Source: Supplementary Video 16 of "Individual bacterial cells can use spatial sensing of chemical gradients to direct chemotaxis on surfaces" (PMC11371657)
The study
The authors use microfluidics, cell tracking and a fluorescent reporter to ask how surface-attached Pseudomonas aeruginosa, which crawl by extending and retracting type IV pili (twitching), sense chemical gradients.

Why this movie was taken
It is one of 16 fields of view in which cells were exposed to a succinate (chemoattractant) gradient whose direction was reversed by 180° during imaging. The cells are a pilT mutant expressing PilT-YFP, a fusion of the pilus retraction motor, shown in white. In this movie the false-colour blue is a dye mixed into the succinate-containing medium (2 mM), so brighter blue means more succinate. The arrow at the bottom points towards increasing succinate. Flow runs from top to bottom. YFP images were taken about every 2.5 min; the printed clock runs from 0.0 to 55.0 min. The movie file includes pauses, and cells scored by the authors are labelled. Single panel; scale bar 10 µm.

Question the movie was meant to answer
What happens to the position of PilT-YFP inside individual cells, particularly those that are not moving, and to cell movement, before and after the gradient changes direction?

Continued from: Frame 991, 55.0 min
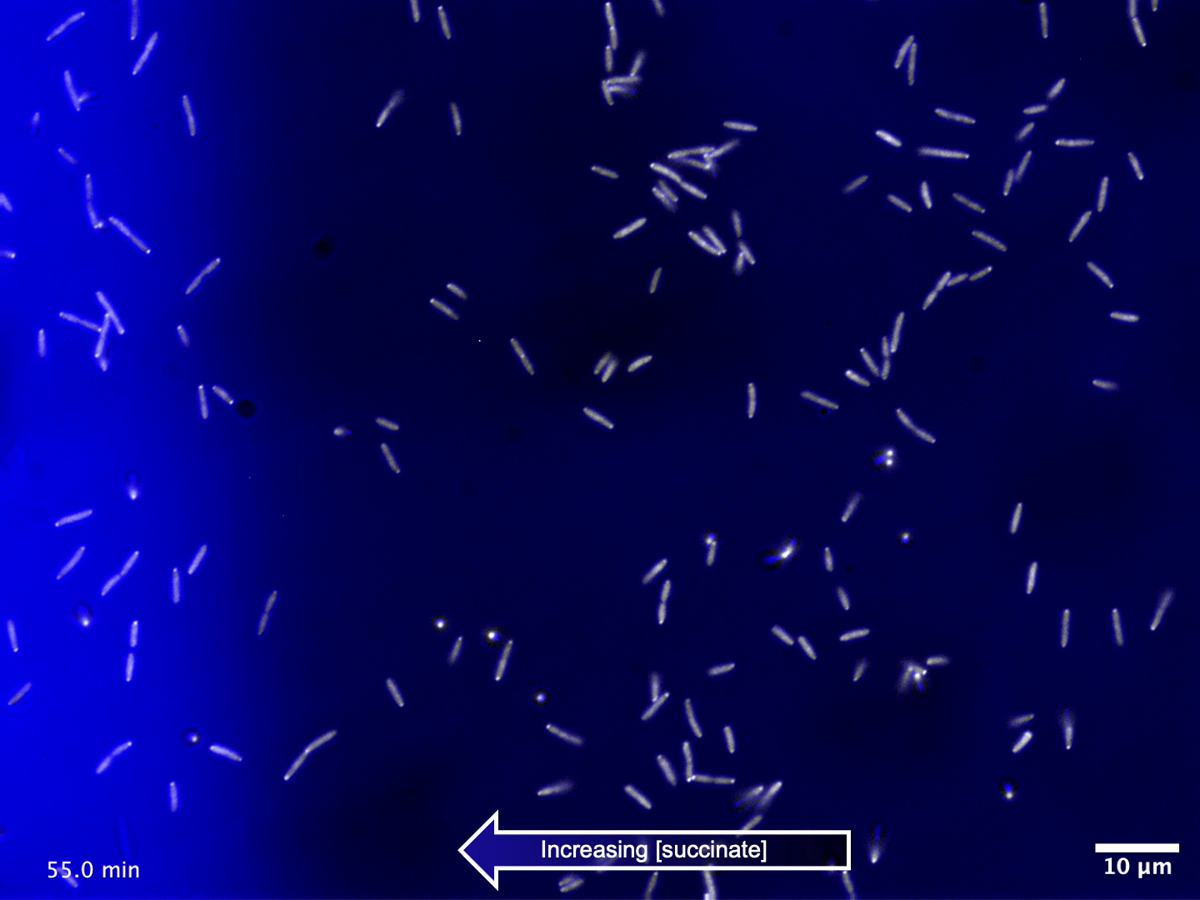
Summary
*P. aeruginosa* twitches by extending pili from its poles and retracting them, using PilT as the retraction motor. A stationary cell can still compare succinate between its poles, and PilT-YFP reports where motor gathers, though not whether it pulls. From 0 to 22.5 min succinate rose in one direction, steepest mid-field. Most cells barely travelled, and their PilT spots were mixed across the field, leaning up-gradient only on the poor side. One long rod crawled up-gradient behind a leading-pole spot, while another crawled down-gradient. Division, tilting and exchange with the flow reshaped the population more than crawling did. At 25.0 min succinate was nearly even, and by 27.5 min it rose the opposite way. The reversed gradient then sharpened as the far side lost succinate. By 30.0 min the long rod and the nearly stationary cell 7 had both moved their PilT spot to the source-facing pole, and the long rod reversed. Marked cells 5 and 6 crawled toward the new source, 3 and 4 away; others climbed upstream. No field-wide switch was visible.

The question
This movie answers it partly. The frames from 0 to 22.5 min give the baseline, 25.0 to 27.5 min the reversal, and 30.0 to 55.0 min the response. Cell 7 is the clearest nearly stationary case: its spot switched between 27.5 and 30.0 min, when succinate around it was already steady, as expected if cells compare concentrations along their bodies. It did not last, and a delayed response to the earlier rise cannot be excluded. Of followed cells travelling more than 1 µm, 19 went up the first gradient and 6 down it by 20.0 min; after 27.5 min, 27 went toward the new source and 17 away. This weak bias follows the reversal but is small beside the scatter. Many cells ended in shallow gradients, focus softened spots from 35.0 to about 50.0 min, and the authors' scoring includes "incorrect" cells, so pooling across fields is needed.

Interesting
1. The long rod that crawled about 9 µm toward the first source reversed between 27.5 and 30.0 min as its PilT spot changed poles, then travelled about 3 µm back. I am confident of its identity, because it can be followed through every interval, but unsure of the cause: succinate around it rose and then fell, so it could have sensed either time or space. Frequent imaging with no-reversal controls would test it.

2. Several rods climbed upstream, up to about 6 µm, mostly across the gradient. Upstream pulling could compete with chemotaxis. I am confident of the movement, less so that pili cause it; varying the flow speed and using pilus-less mutants would separate the two.

3. Motor position often predicted travel even when the cell was "wrong": cells 3 and 4 showed spots at the pole facing away and crawled away from the source. Perhaps the shallow gradient there gave a weak signal. I am moderately sure of the link and unsure of the reason; comparing errors between steep and shallow regions across all fields would test it.

